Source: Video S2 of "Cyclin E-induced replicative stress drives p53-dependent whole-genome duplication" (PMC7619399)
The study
The authors use live imaging and flow cytometry of cultured human cells to ask how stress during DNA replication affects cell-cycle progression and DNA content.

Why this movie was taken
To follow U2OS osteosarcoma cells treated with the DNA polymerase inhibitor aphidicolin, without induced cyclin E. The opening title card reads 'U2OS+aphidicolin +Chk1 inhibitor at 48 h, 48-96 h'; Chk1 is a checkpoint kinase. The file may also hold other segments (for example aphidicolin alone or with a Wee1 inhibitor); their number and order are unsure, so read each title card. Cells carry FUCCI reporters, merged with phase contrast (grey): mCherry-Cdt1 fragment (red) and mVenus-geminin fragment (green). Red alone is scored as G1, green alone as S, both together (yellow) as G2. The line also carries H2B-mTurquoise, not evident as a separate colour here. Images were taken every 20 min with a 20x objective. A clock is printed top left (last frame 95:20:00, read as h:min:s); a scale bar of unstated length is at bottom right.

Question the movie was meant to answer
How do the FUCCI colours, nuclear appearance and cell shape of individual cells change over time under each treatment named on the title cards?

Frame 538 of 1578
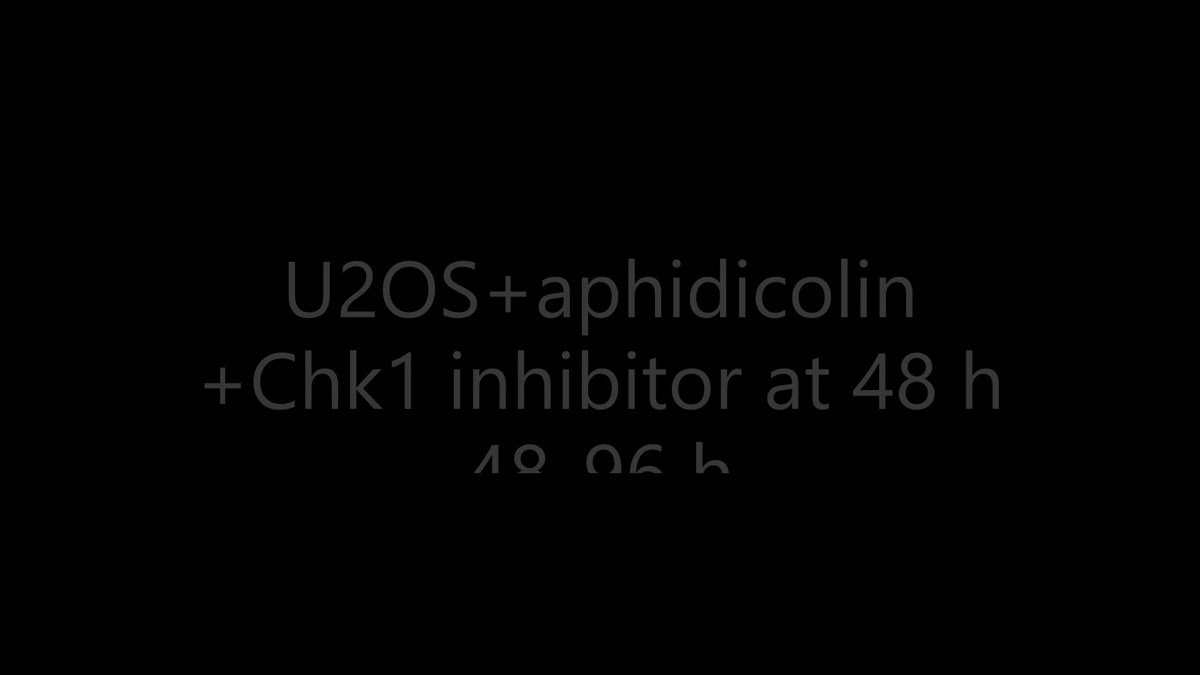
U2OS cells held in aphidicolin alone mostly leave the cycle by skipping mitosis, as the 48–96 h segment before this title card shows. The mCherry-Cdt1 fragment marks G1 and is destroyed in S phase; mVenus-geminin builds up from S phase until APC/C destroys it; both together are scored as G2.

At 48:00, about 80% of some 180 flat nuclei hold geminin. Many gain Cdt1, then lose geminin gradually while staying flat, single and large. Of 136 geminin-positive nuclei, at least 53 could be followed into a Cdt1-only state without rounding, at a median of about 64 h. By 96 h about 80% are Cdt1-only, nuclei have enlarged from roughly 410 to 535 µm², and their number has not risen. Only about a dozen cells are round at once, though some do round and leave fragmented nuclei. APC/C is therefore probably switching on outside mitosis. In RPE1 cells, DNA damage in G2 does this through p53 and p21, leaving tetraploid G1 cells [PMC12316910].

From other work, ATR and Chk1 restrain CDK1 when forks stall. The new card adds a Chk1 inhibitor at 48 h. If that brake blocks mitosis, cells should round and divide rather than bypass.

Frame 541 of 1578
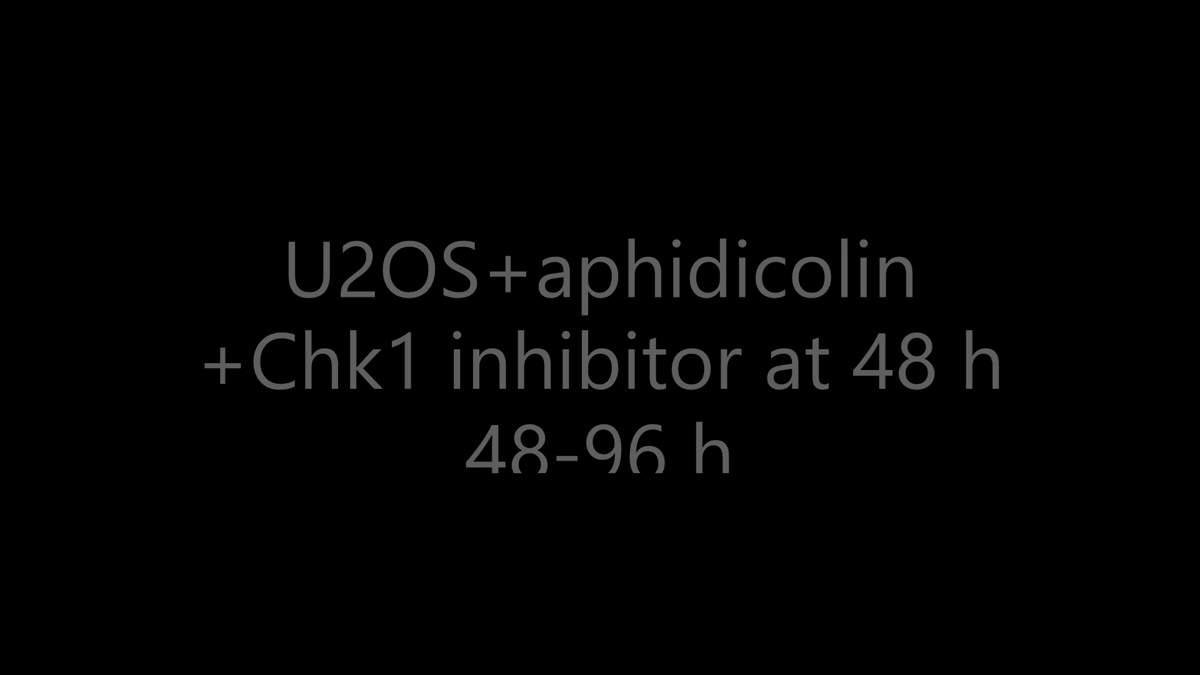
The U2OS cells are still not in view, so this interval adds no evidence about their cycle state: only the title card becomes more legible, confirming aphidicolin with the Chk1 inhibitor added at 48 h and a window of 48–96 h. No biological time can be read from it.

The card does sharpen what the first cell images can tell us. If imaging begins right at inhibitor addition, the opening frames should approximate the state left by aphidicolin alone, and will serve as each cell's own baseline. Cells still holding geminin then would probably be the ones most dependent on Chk1, because their CDK activity is what the kinase holds back; cells with only the Cdt1 fragment would have less to release. Which of these states predominates, and whether any cell then rounds up, divides or dies, remains to be seen.

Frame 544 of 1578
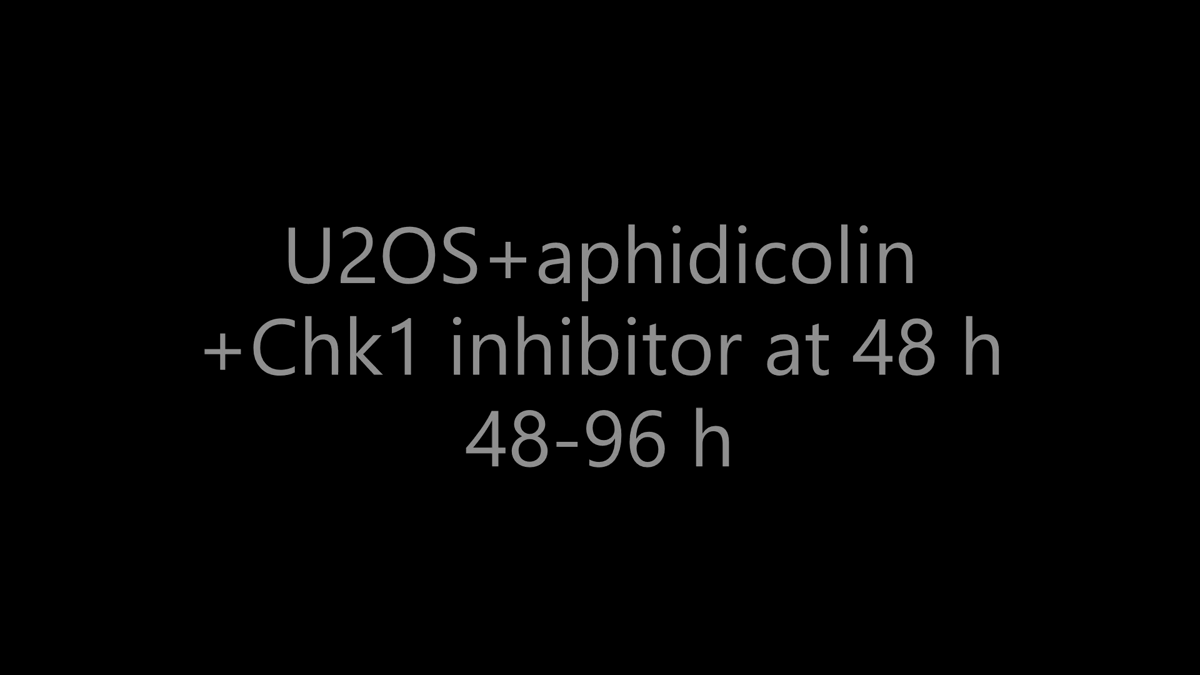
The U2OS cells remain out of view, so nothing about their response can be read from this interval; the title card has only become fully legible, with the same treatment and the same 48–96 h window, and no clock is running.

The complete card does fix the logic of the experiment. Because the Chk1 inhibitor joins aphidicolin only at 48 h, the cells should have had an intact Chk1 response during the first two days, and any change after that tests whether they still depend on the kinase to hold their state. The preceding aphidicolin-only segment covers the same hours and serves as the control: its cells lost geminin slowly, over many hours, while flat and undivided. A prompt, shared wave of rounding would therefore suggest that Chk1 was actively keeping cells out of mitosis. A slow shift to Cdt1 alone, without rounding, would be no more than aphidicolin already produces.

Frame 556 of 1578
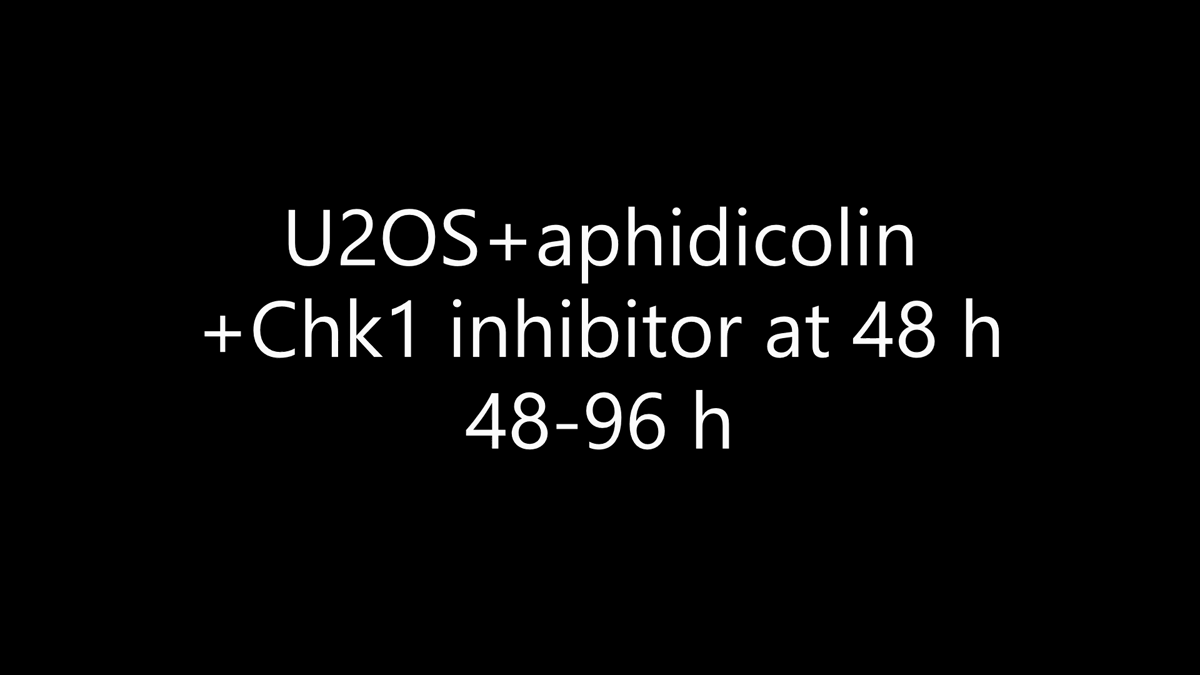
The U2OS cells are still out of view, and with only the title card showing and no clock running, this interval says nothing about their response to Chk1 inhibition.

One point about the reporters will matter once the cells appear. Scoring geminin alone as S and both markers as G2 suggests that this Cdt1 fragment is probably the type destroyed by CRL4-Cdt2, which in other work acts on Cdt1 bound to PCNA loaded on DNA. If so, a cell with geminin alone probably still has PCNA on its replicating or stalled DNA. Return of Cdt1 alongside geminin would suggest that this PCNA has been unloaded, but would not prove that the genome was fully copied, because aphidicolin could leave under-replicated regions. The G2 score should therefore be read as a reporter state, with DNA content needing a separate measurement.

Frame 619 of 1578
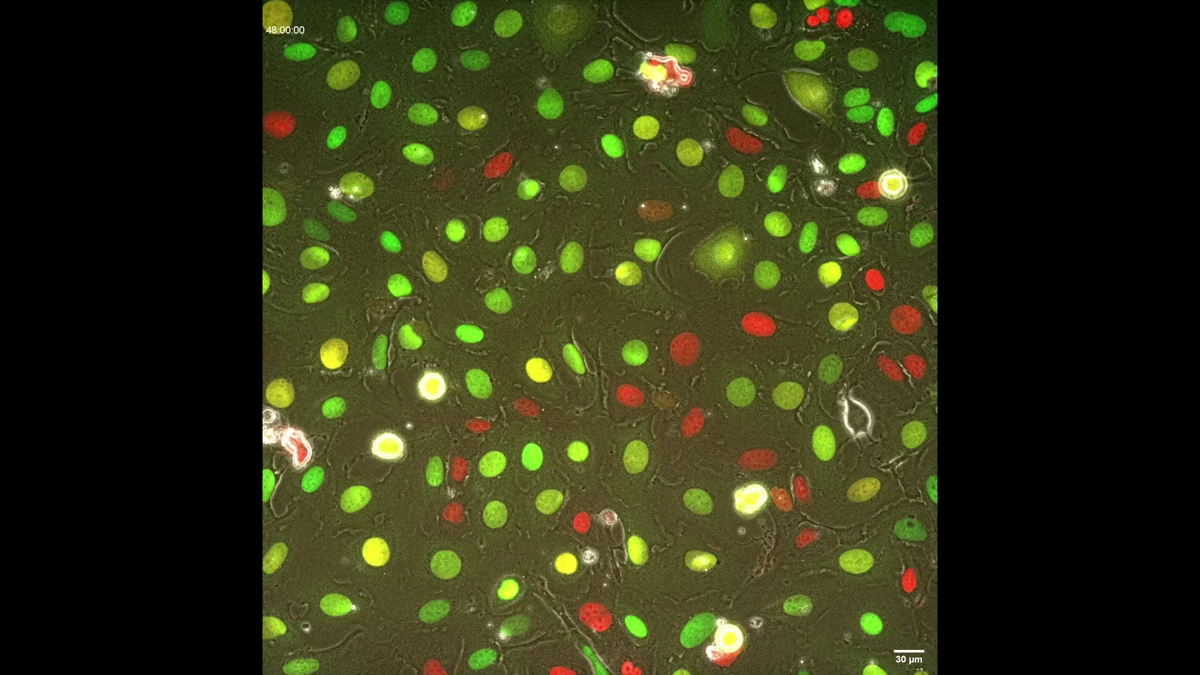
After two days in aphidicolin, most U2OS cells sit between S phase and mitosis. At 48:00 h most nuclei hold geminin, from geminin alone to a graded mix with Cdt1, so APC/C is largely off and many cells have probably slowed in S or reached a G2-like state. About a fifth carry Cdt1 alone, the same share as in the aphidicolin-only field at this hour; there, flat geminin loss without division was common, so many of the large ones here have probably bypassed mitosis too. Many nuclei span roughly 25 µm by the 30 µm bar, large for U2OS, probably because growth continued while division was delayed.

The block is leaky. Several bright, rounded cells carry both markers and are probably mitotic, although dying cells can also round. A few still-spread cells have reporter throughout the cytoplasm, suggesting that the nuclear envelope has just broken down. Shrunken, blebbed cells and a cluster of small Cdt1-only nuclear bodies suggest death and faulty mitosis. Because this field matches the control so closely, most of what it shows reflects aphidicolin alone.

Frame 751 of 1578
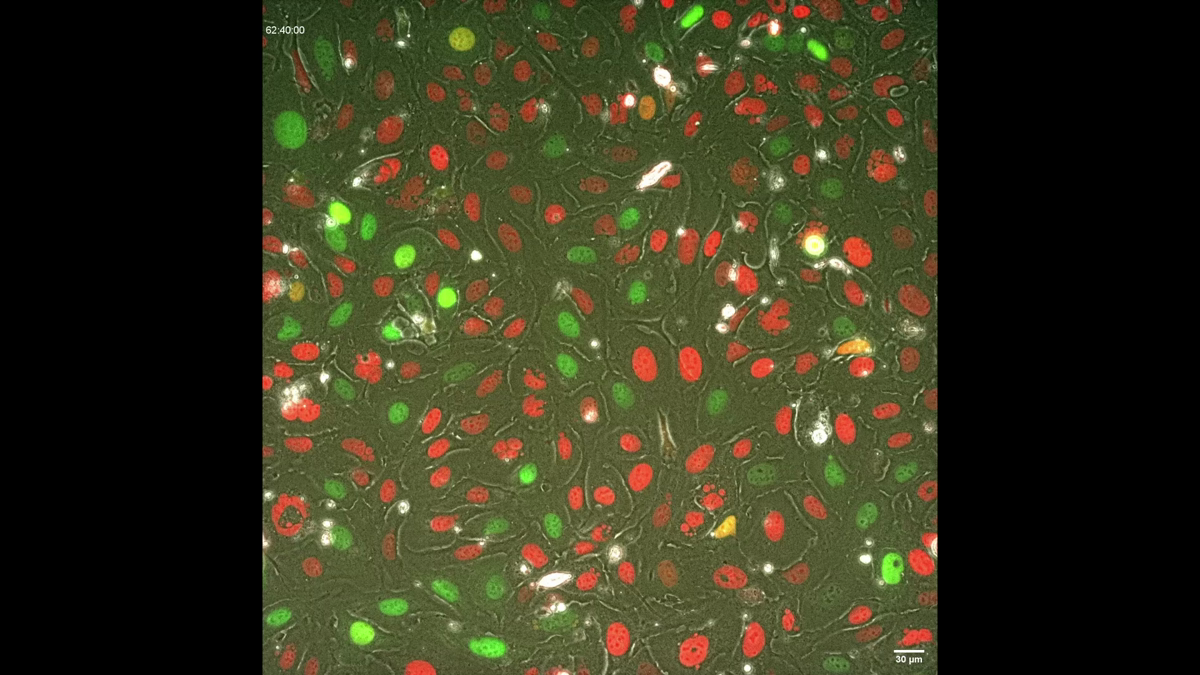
Chk1 inhibition diverts arrested cells from bypass into mitosis. By 50:20 dozens carrying both markers have rounded, and by 53:00 many have been replaced by spread cells with Cdt1-only nuclei about half the size of those in aphidicolin alone. Nuclei rise from about 150 to 205 by 60 h, so geminin loss here mostly follows division. In aphidicolin alone over the same hours, few cells rounded and nuclear number did not rise, so Chk1 was holding these cells out of mitosis, probably by restraining CDK1.

Exit is uneven. Some cells stay round for hours, and lobed or fragmented Cdt1-only nuclei accumulate, probably because under-replicated DNA was mis-segregated or cells slipped out of mitosis; DNA content cannot be read from this. Shrunken, phase-bright remnants indicate that others died.

Two large Cdt1-only nuclei near the centre stay flat and undivided throughout, consistent with cells that had already lost geminin being insensitive. From about 55 h, dim geminin-only nuclei appear among the small ones, probably daughters entering S phase despite aphidicolin. A large, flat Cdt1-only nucleus near the bottom edge also exchanges Cdt1 for geminin between about 56 and 60 h, without rounding. The rounded cells at 48:00, which I attributed to leakiness, may have been early responders.

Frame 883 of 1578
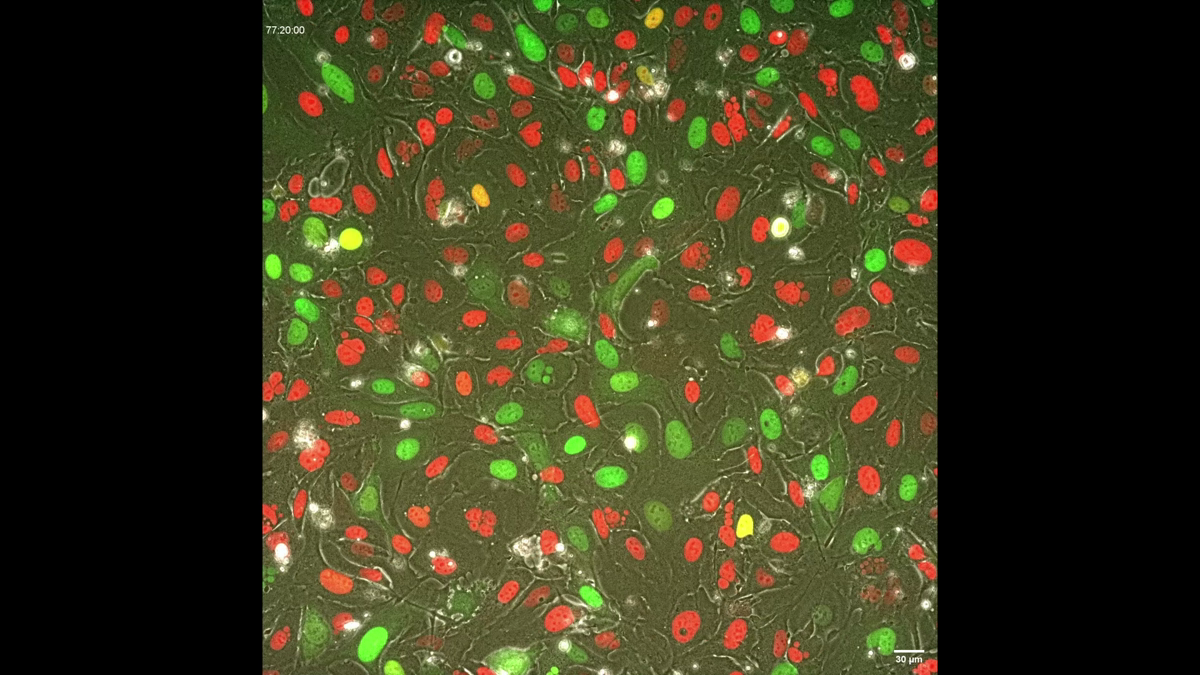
The cells are now splitting into two groups: some re-enter S phase while others stay held in G1. Geminin-only nuclei become more numerous, brighter and often larger, but few new double-positive cells appear and there is no second wave of rounding. Aphidicolin is therefore probably letting cells start S phase but not finish it. Many lobed or fragmented nuclei keep Cdt1 alone, perhaps through p53–p21 arrest after faulty mitosis.

My reading of the two large Cdt1-only nuclei as unresponsive needs correcting: one gains geminin around 72 h, dims through a mixed state and is geminin-only by 77:20, without rounding or dividing. If it had skipped mitosis before filming, this second S phase would be endoreplication; its history was not recorded.

A bright, double-positive cell has stayed round for over 14 h, more like a dying cell than a normal mitosis. Several spread cells now show geminin throughout the cytoplasm, possibly from leaky nuclear envelopes or impaired import.

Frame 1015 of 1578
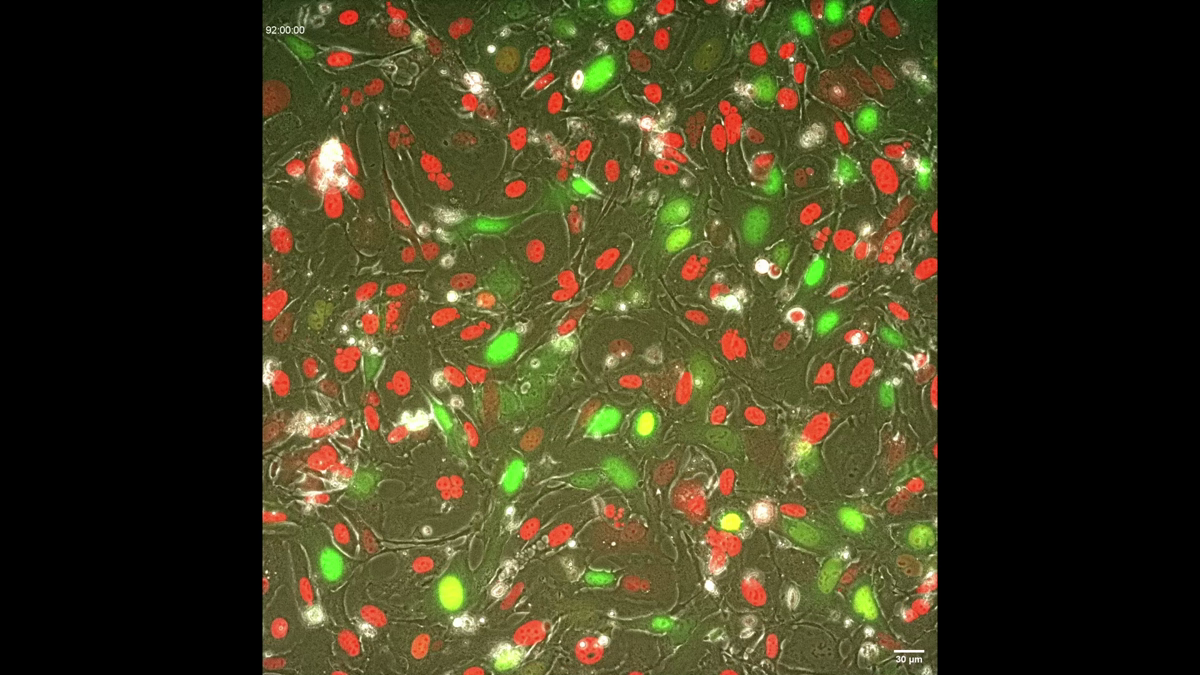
A few cells now seem to get through the S phase they began after release, while the population as a whole loses ground to death and G1 arrest. One large, spread nucleus that was geminin-only at 77:20 slowly regains Cdt1 from about 85 h and is clearly double-positive by 92:00, still without rounding. This is the large nucleus near the bottom edge that changed from Cdt1 alone to geminin alone at about 56–60 h, so it has moved from a G1-like through an S-like to a G2-like state in about 35 h without dividing. My earlier view that aphidicolin lets cells start but not finish S is therefore too strict, although the genome may not be fully copied.

Entry into S also continues. A large Cdt1-only nucleus dims after 79:40, passes through a faint mixed state by 81:40–83:00 and is geminin-positive by 84:20, still undivided, as expected when Cdt1 destruction precedes geminin build-up.

Even so, geminin-positive nuclei become fewer and phase-bright remains accumulate, so some are probably dying; I see no second mitotic wave. Lobed Cdt1-only nuclei persist, fitting durable arrest. One compact double-positive cell stays nearly unchanged for 15 h, and another collapses after 80 h, supporting death over ordinary mitosis.

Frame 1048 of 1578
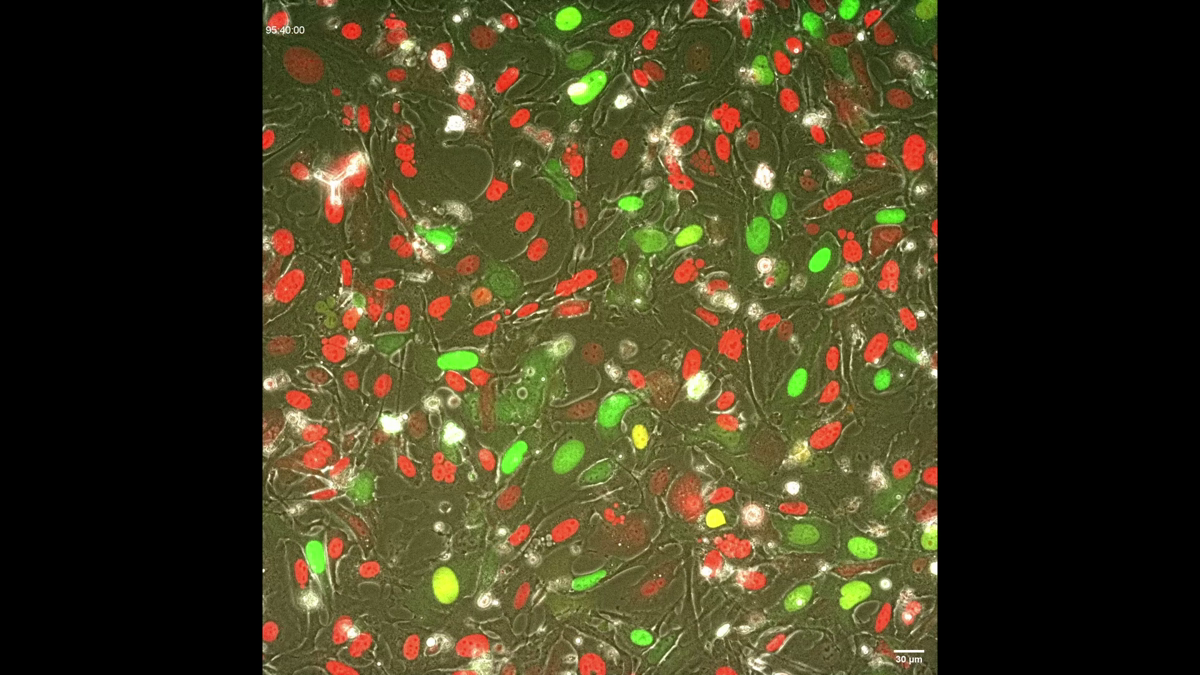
Near the end of two days under the Chk1 inhibitor, the population's states change little: most U2OS cells remain held with Cdt1 alone, a minority carry geminin, and I see no mitotic rounding followed by division. The clearest event is a death from the geminin-positive state. A slender, spread cell with geminin alone keeps its shape until 94:20, then by 95:00 has contracted into a compact, phase-bright body that does not respread or yield daughters by 95:40. It never gains visible Cdt1, so it probably died in S phase rather than entering mitosis, perhaps after stalled forks collapsed without Chk1 protection.

One large, flat, double-positive nucleus shifts slightly further toward Cdt1 while keeping geminin, without rounding. This supports slow progress into a G2-like state. A smaller double-positive nucleus, in a cell that stays spread, shrinks by about a fifth after 94:40 as its balance tips from geminin toward Cdt1. It may be dying or beginning to lose geminin without mitosis; its record ends too soon to tell.

Clustered and lobed Cdt1-only nuclei persist, including a four-lobed one, consistent with durable arrest after faulty mitosis.

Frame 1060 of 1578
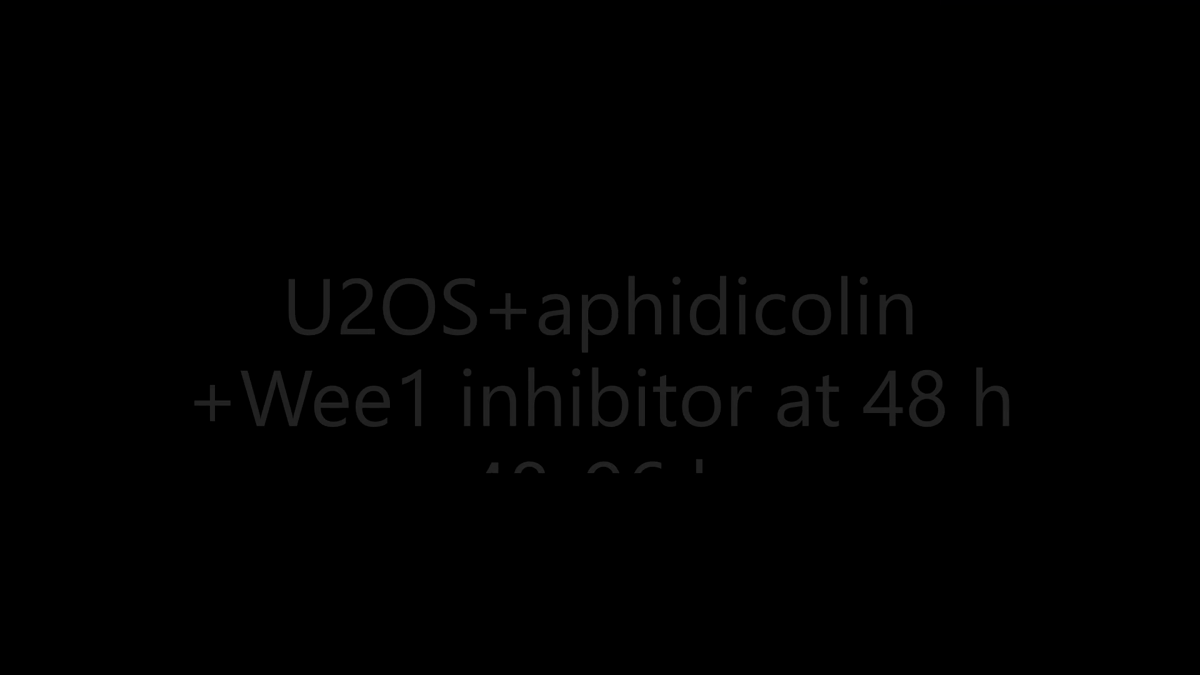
The Chk1-inhibited cells have reached the end of their record at 95:40 with no further change, and the title card now names a new condition: U2OS cells in aphidicolin with a Wee1 inhibitor added at 48 h. The partly legible last line probably gives the same 48–96 h window. No cells from this segment are visible yet, so their response is unknown.

From other work, Wee1 directly places the inhibitory phosphate on CDK1 and CDK2, whereas Chk1 acts upstream, largely by restraining the CDC25 phosphatases that remove it. If that phosphate is what holds arrested cells out of mitosis, Wee1 inhibition should reproduce the prompt rounding and geminin loss with division. Because it acts directly on the CDKs, it might also force geminin-only cells into mitosis before replication is complete, giving more fragmented nuclei and death. Flat cells that have already lost geminin should respond less at first.

